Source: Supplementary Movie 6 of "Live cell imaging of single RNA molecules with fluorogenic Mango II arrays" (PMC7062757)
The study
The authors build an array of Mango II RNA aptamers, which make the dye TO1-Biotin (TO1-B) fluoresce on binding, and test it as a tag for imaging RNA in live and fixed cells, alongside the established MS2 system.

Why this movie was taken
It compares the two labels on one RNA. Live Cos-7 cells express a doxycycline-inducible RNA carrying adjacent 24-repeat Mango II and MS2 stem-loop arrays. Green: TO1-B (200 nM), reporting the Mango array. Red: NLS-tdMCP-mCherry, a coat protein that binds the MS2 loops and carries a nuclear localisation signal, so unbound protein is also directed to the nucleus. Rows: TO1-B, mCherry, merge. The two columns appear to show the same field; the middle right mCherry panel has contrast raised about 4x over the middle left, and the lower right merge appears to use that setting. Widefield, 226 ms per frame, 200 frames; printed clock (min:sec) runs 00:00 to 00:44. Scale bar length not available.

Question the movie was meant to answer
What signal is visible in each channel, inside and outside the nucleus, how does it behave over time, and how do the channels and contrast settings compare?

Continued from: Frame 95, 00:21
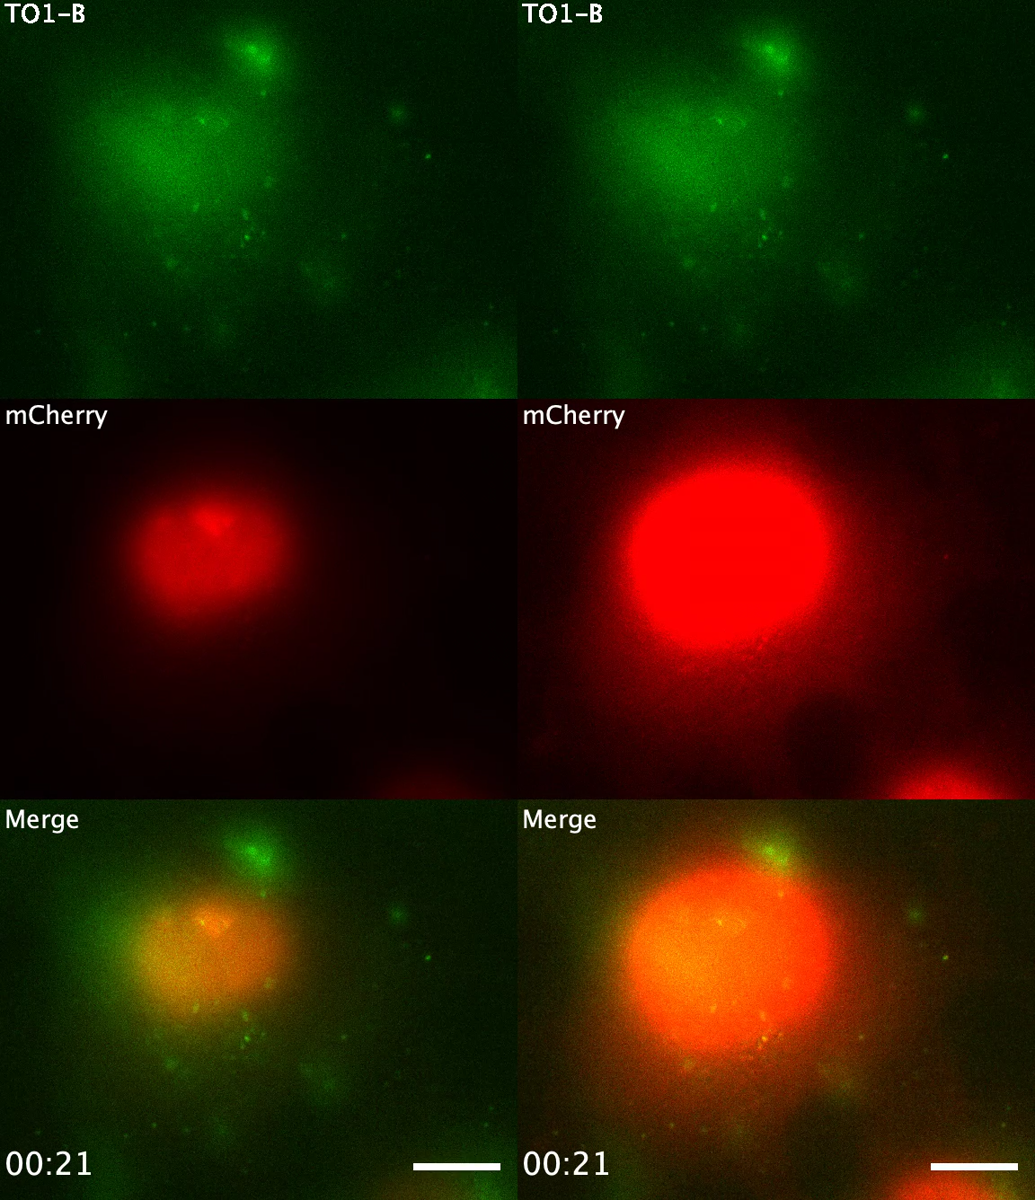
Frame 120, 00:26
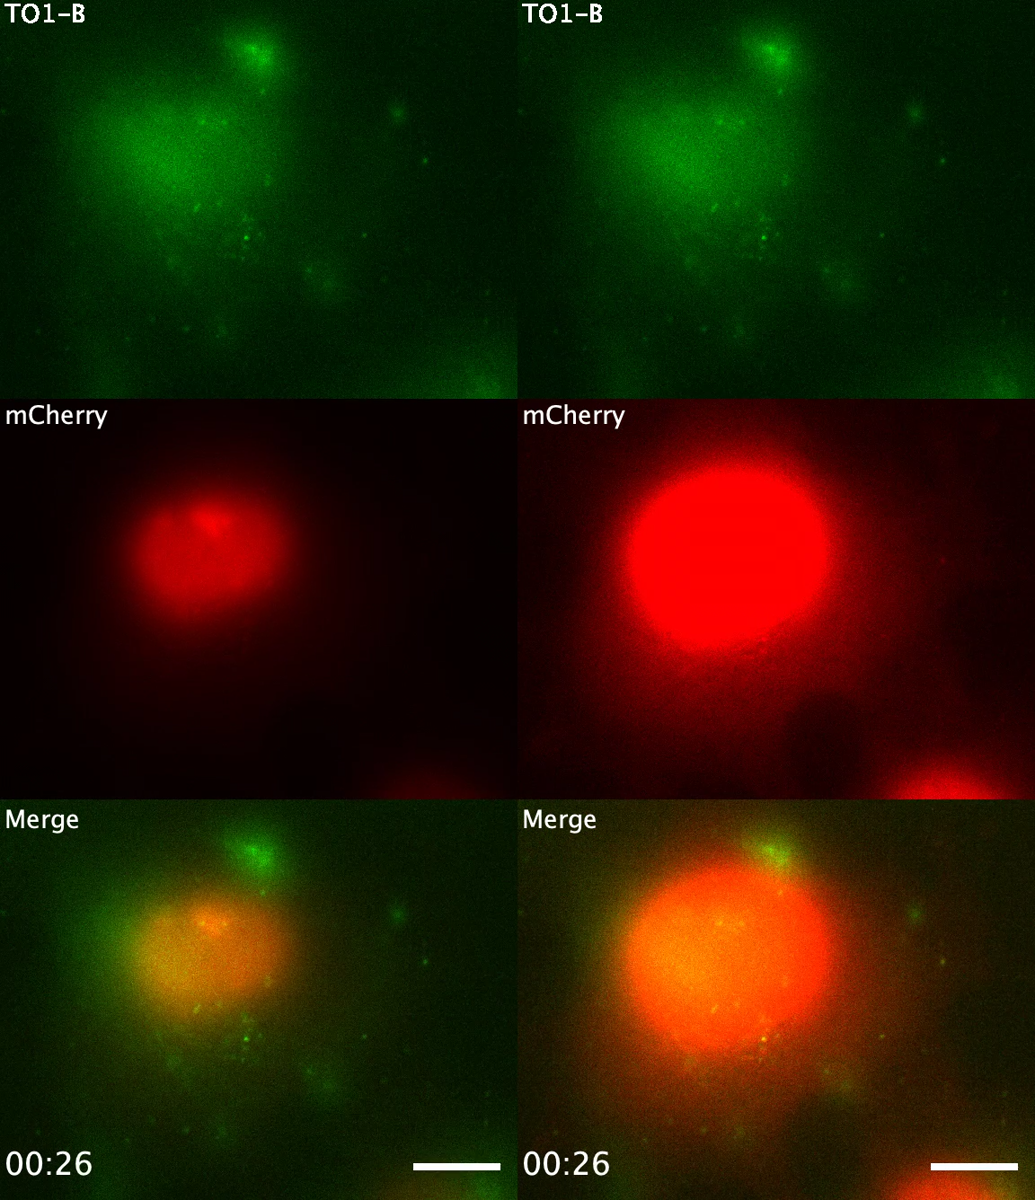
The less mobile cytoplasmic puncta now show the two behaviours expected of RNA particles that alternate between being held and moving. The isolated dual-label particle waits until about 00:23, takes one short step sideways and toward the nucleus, then holds its new position. Both its labels dim by about half over this time, so it has probably sunk out of focus with its tags still joined.

The punctum between it and the perinuclear cluster behaves differently. It stays almost fixed until about 00:25, then slides away from the nucleus, covering about a fifth of the scale bar in a little over a second. It can be followed from frame to frame, so this is one particle rather than a second one coming into focus, and its weak mCherry spot slides with it. Nearly straight, one-way movement after a long wait is what a brief motor run would produce; release from a tether followed by diffusion, or local flow, is also possible.

The cluster keeps its layout but fades to one dominant TO1-B punctum, while mCherry grains remain at its edge, as expected if the dye bleaches faster than mCherry. The nuclear coat-protein patch and weak TO1-B foci remain anchored.

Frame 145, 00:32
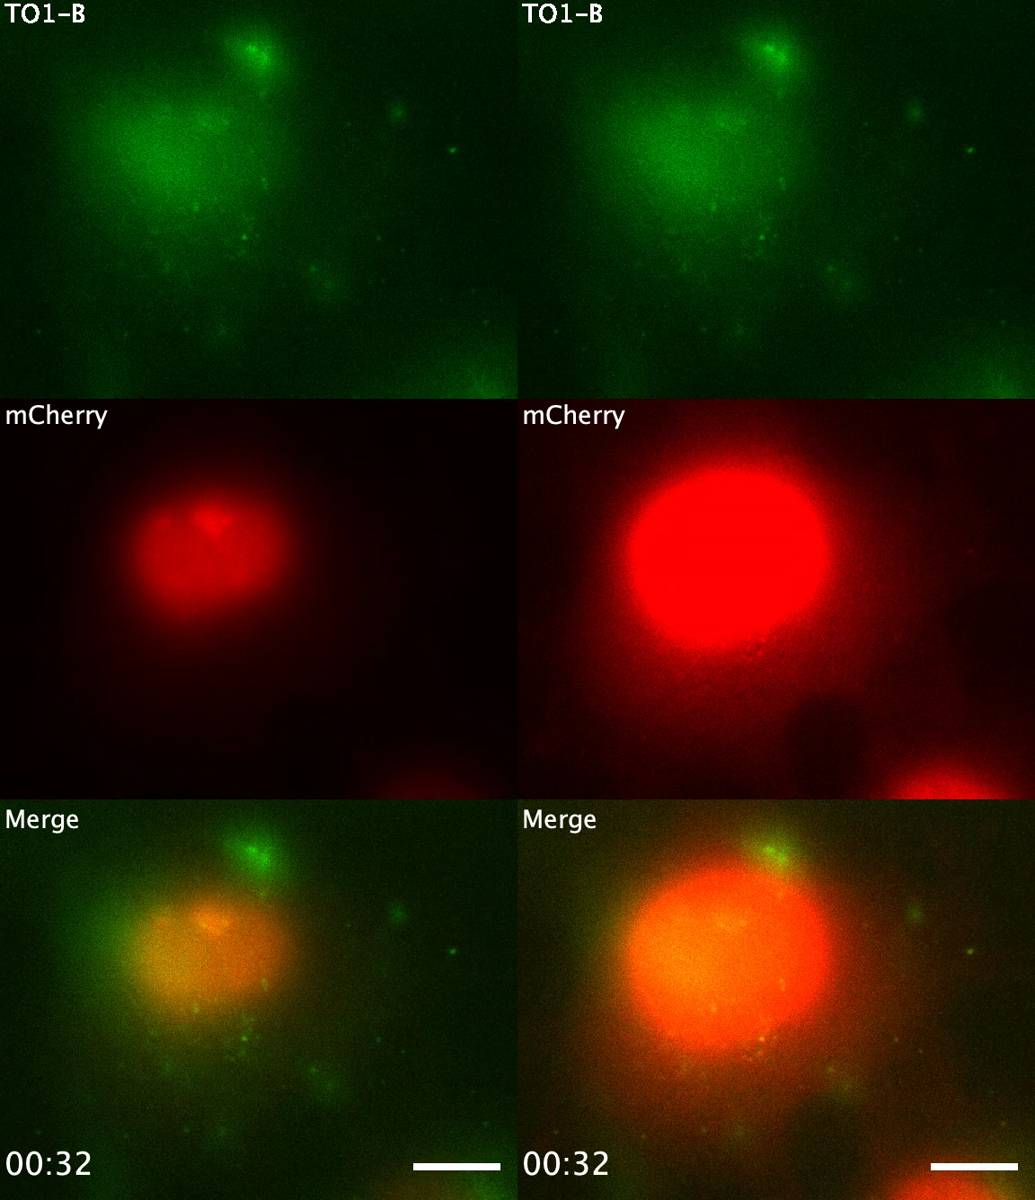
The isolated dual-label particle now makes its longest excursion so far, as an RNA released from its tether might. It holds until about 00:27, steps slightly outward, drifts partway back by 00:30, then moves away from the nucleus over the last two seconds, covering roughly a quarter to a third of the scale bar. Nearby TO1-B structures and the nucleus stay put, so the cell has not simply shifted. This persistent direction makes a short motor run more plausible than earlier notes allowed, but diffusion or local cytoplasmic flow could also produce one such stretch.

Both labels brighten again early in this interval, as a particle returning to better focus would. The mCherry spot stays under the TO1-B punctum through the whole excursion, dimmer at the end but still above background, so the joint movement is secure.

The punctum nearer the cluster pauses until about 00:28, then slides outward again by about a seventh of the scale bar in less than a second and stops. Its weak mCherry makes the same move. Two pauses and two quick slides in the same direction favour a short transport run along a track more than a random wander, though they do not prove it. The cluster's dominant spot and the nuclear TO1-B foci dim in place, while the coat-protein patch remains, as expected if dye bleaching outpaces mCherry loss.

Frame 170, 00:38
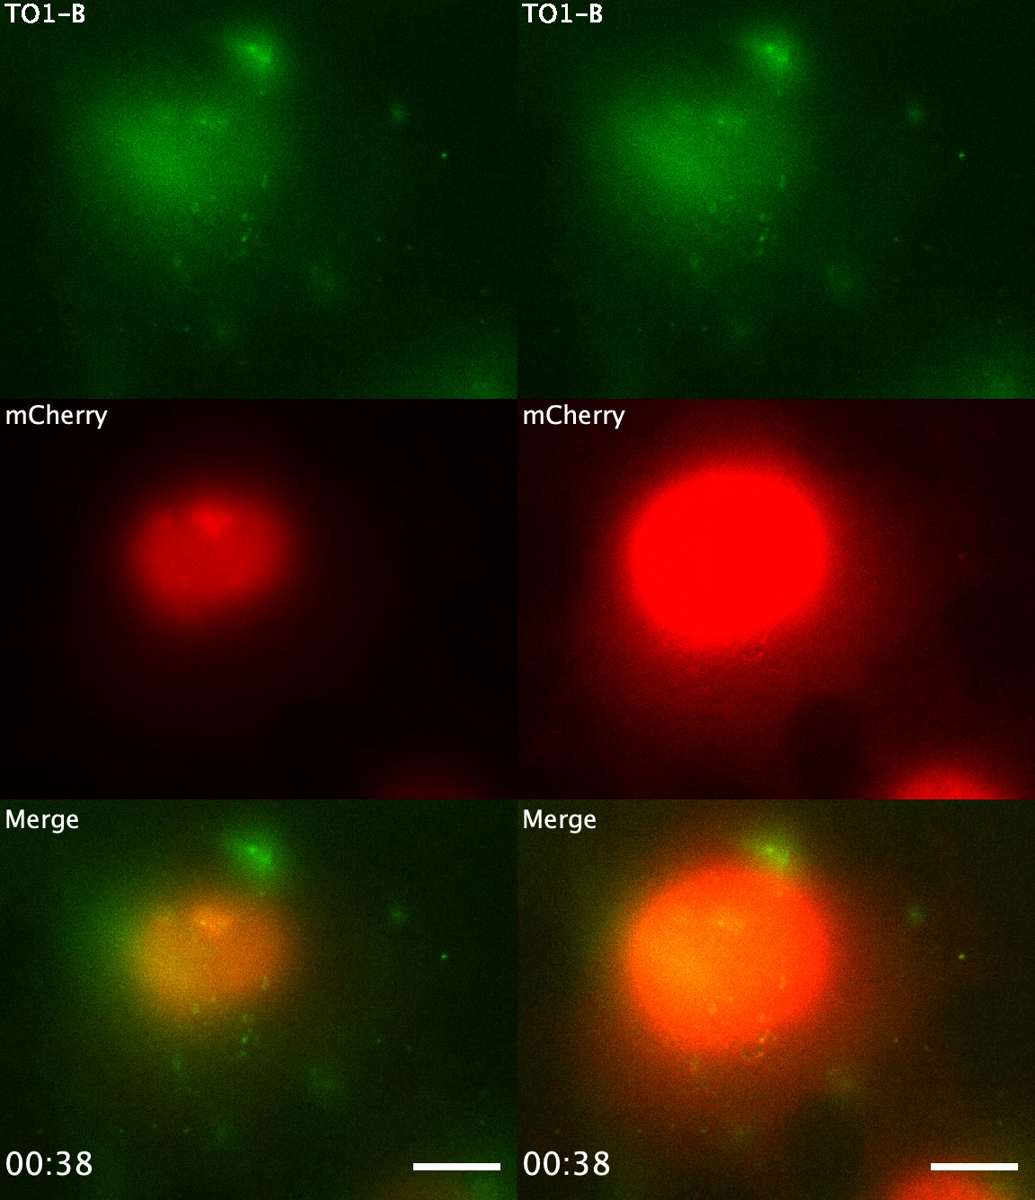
The isolated particle drifts partway back toward the nucleus instead of continuing its outward excursion, so a sustained motor run now looks less likely for it than confined wandering or local cytoplasmic movement. It retreats by roughly a tenth of the scale bar, in small steps rather than one jump. Its mCherry spot brightens again from about 00:36 and lies under the sharp TO1-B punctum, as it has along the whole path.

Fading has nearly stopped: the haze and the nuclear TO1-B foci hold about level, and the perinuclear cluster is slightly brighter around 00:33 to 00:37 than just before. Simple bleaching would not reverse, so a small focus change, and perhaps fresh dye binding to Mango, probably contribute. In fixed cells, Mango fluorescence is known to last far longer under pulsed than under constant light (PMC5811451). mCherry grains at the cluster's edge sharpen, partly because the nuclear glare has shrunk, and several overlie TO1-B puncta, which suggests further dual-labelled RNAs in the cluster.

The punctum between cluster and isolated particle barely moves after its outward slides and keeps its weak mCherry partner.

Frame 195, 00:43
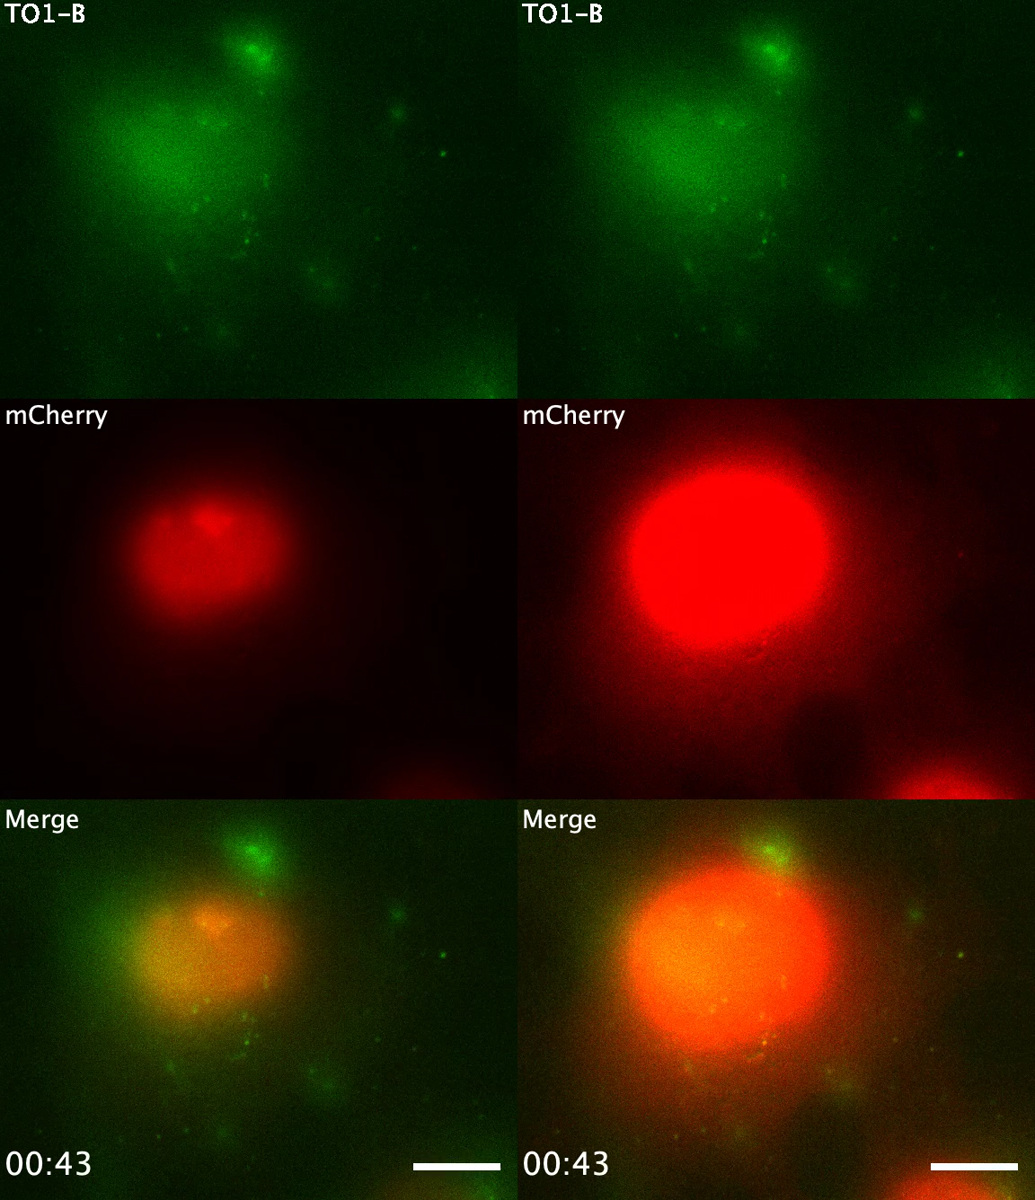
The isolated dual-label particle has paused again, as an RNA held on a loose tether would. It shifts by no more than the jitter seen while it was waiting earlier, without resuming its outward excursion or its drift back. TO1-B and mCherry both hold steady at one place, mCherry at roughly two thirds of its opening brightness. Both labels have followed one path for the whole movie, so this is the best-supported RNA particle carrying both arrays. Whether it holds one RNA or several remains unknown.

Puncta in the perinuclear cluster shuffle locally and stay confined. The mCherry grains beside them remain and form a short arc beside a darker area; faint TO1-B puncta lie along the same arc, so it more likely consists of several dual-labelled particles lined up at the edge of an organelle than of coat protein alone. Nuclear glare leaves that uncertain. The punctum between the cluster and the isolated particle stays in place with its weak mCherry partner.

Nuclear coat protein and its bright patch persist, with weak TO1-B foci over it. The site is anchored, but transcription or export there is not shown.

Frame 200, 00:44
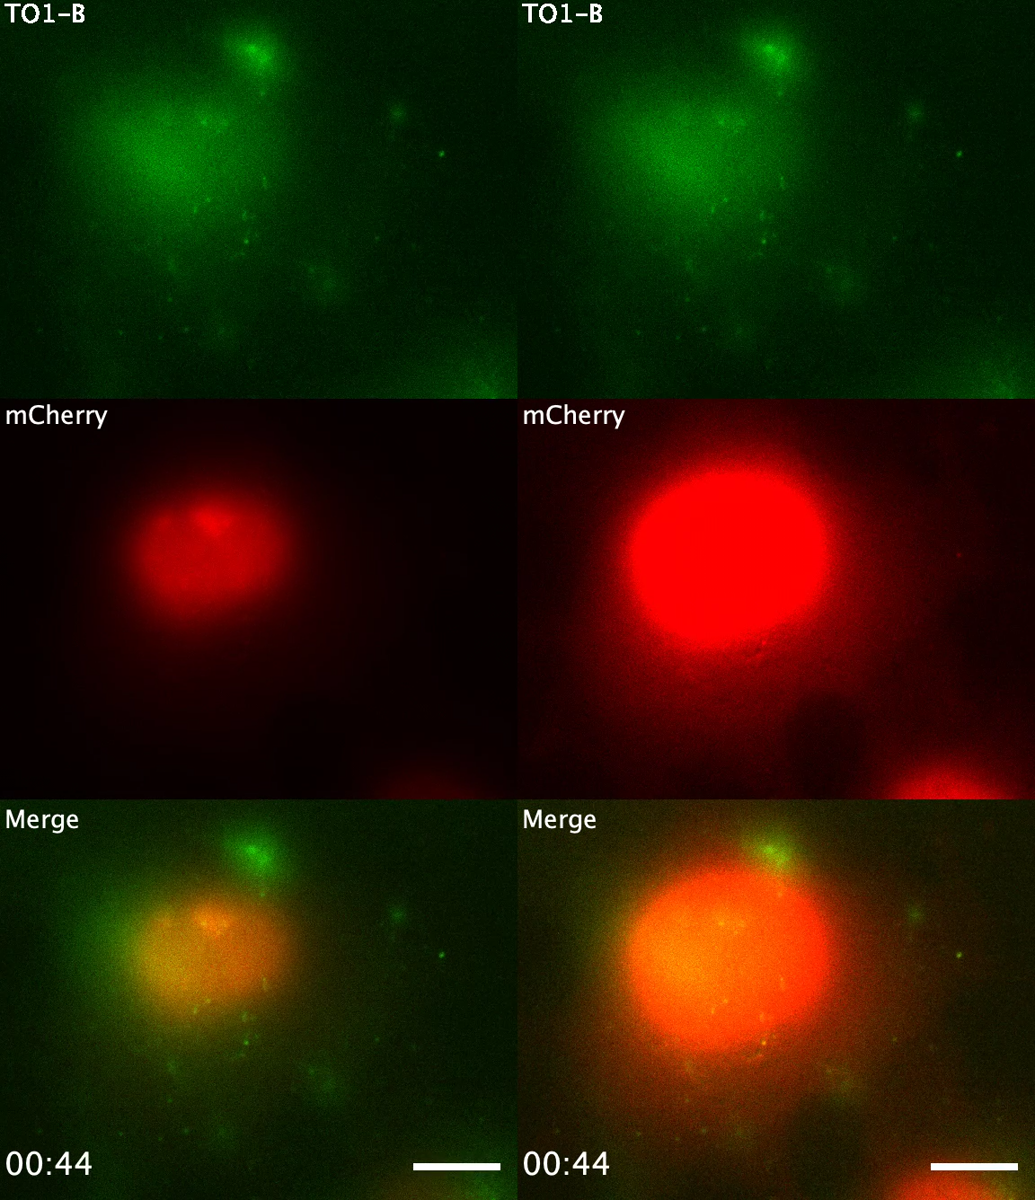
The labelled RNA system is essentially unchanged over this last second. The isolated dual-label particle moves no more than its resting jitter, so it ends the movie still held or confined. TO1-B marks it clearly, and its mCherry lies at the same place, small and, by eye, visible only with raised contrast, but still well above the surrounding cytoplasm. Puncta in the perinuclear cluster shift slightly among themselves without leaving, and the arc of mCherry grains remains beside them.

The nuclear coat-protein patch and the weak TO1-B foci over it also stay put, so no RNA is seen leaving that site. The labels differ mainly in background: NLS-directed coat protein, much of it probably unbound, fills the nucleus and leaves little mCherry contrast in the cytoplasm, whereas TO1-B makes the same particles easy to see. Averaged over about two seconds, roughly half or more of the TO1-B puncta outside the nuclear glare have an mCherry spot beneath them. The rest could be RNAs with too little coat protein to detect, or trapped dye.

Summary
Each inducible RNA carries Mango II aptamers, which switch on TO1-B fluorescence, and MS2 loops, which recruit NLS-tdMCP-mCherry. The NLS concentrates coat protein in the nucleus, so mCherry fills the nucleus throughout. A bright coat-protein patch near one nuclear edge, with small TO1-B foci over it, stays anchored from 00:00 to 00:44. It may hold accumulated or newly made RNA, but no RNA is seen leaving it. In the cytoplasm, the perinuclear puncta mostly jostle locally, as confined particles would, while one spot at the nuclear edge creeps over the nuclear margin until about 00:04 and then halts. The clearest isolated punctum carries both labels in every frame. It makes brief steps and pauses from about 00:07, ranges farthest outward by 00:32, drifts partway back by 00:38, then pauses, as expected for RNA that is tethered and sometimes released. A second dual-label punctum, nearer the cluster, waits until 00:25, then slides outward twice, by 00:26 and again by 00:29, and stops. Many TO1-B puncta and the haze fade, most strongly in the first seconds, while nuclear mCherry loses less than a tenth. Dye photobleaching is the likely main cause, but the isolated particle's two labels brighten and dim together, which shows that focus also contributes.

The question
The movie largely answers this. Both channels have nuclear signal: dominant mCherry, with TO1-B foci over its brighter patch (00:00, 00:21, 00:44). TO1-B foci also mark many cytoplasmic particles, whereas standard-contrast mCherry shows almost none. Raised contrast saturates the nucleus but reveals weak cytoplasmic mCherry and a spot under the isolated TO1-B punctum, which weakens by about a third overall but never disappears (dimmest near 00:26). Fainter mCherry spots lie under roughly half to two thirds of the TO1-B puncta outside the nuclear glare when noise is averaged over about two seconds, far more than chance would give. The large TO1-B patch has no such partner, so bleed-through does not explain the pairing. Joint movement of two particles supports RNAs carrying both arrays. The exact dual-labelled fraction, how many RNAs each holds, and whether they are exported remain open.

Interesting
First, two dual-labelled particles behave differently: one pauses, steps and reverses, the other makes two quick slides in one direction. This could mean intermittent tethering to cytoskeleton, ER or polysomes, with a brief motor run for the second. I am sure of the motion, much less of its cause. Puromycin, nocodazole and 3D tracking could separate translation, microtubules and flow.

Second, one TO1-B focus over the nuclear coat-protein patch brightens by about 40% between roughly 00:15 and 00:22, then fades, while the patch hardly changes. It could be a burst of new RNA or fresh dye, but a small move into focus is equally plausible; my confidence is low. Z-stacks, DNA FISH for the transgene, RNA FISH against the tags, and transcription inhibition would test this.

Third, the large TO1-B patch beside the nucleus has no clear mCherry partner and loses only about a quarter of its brightness while many puncta fade more. It may be dye trapped in lysosomes, continually replenished or densely packed. I am moderately confident that it is not tagged RNA. Lysosome staining, cells without doxycycline and RNA FISH would test this.

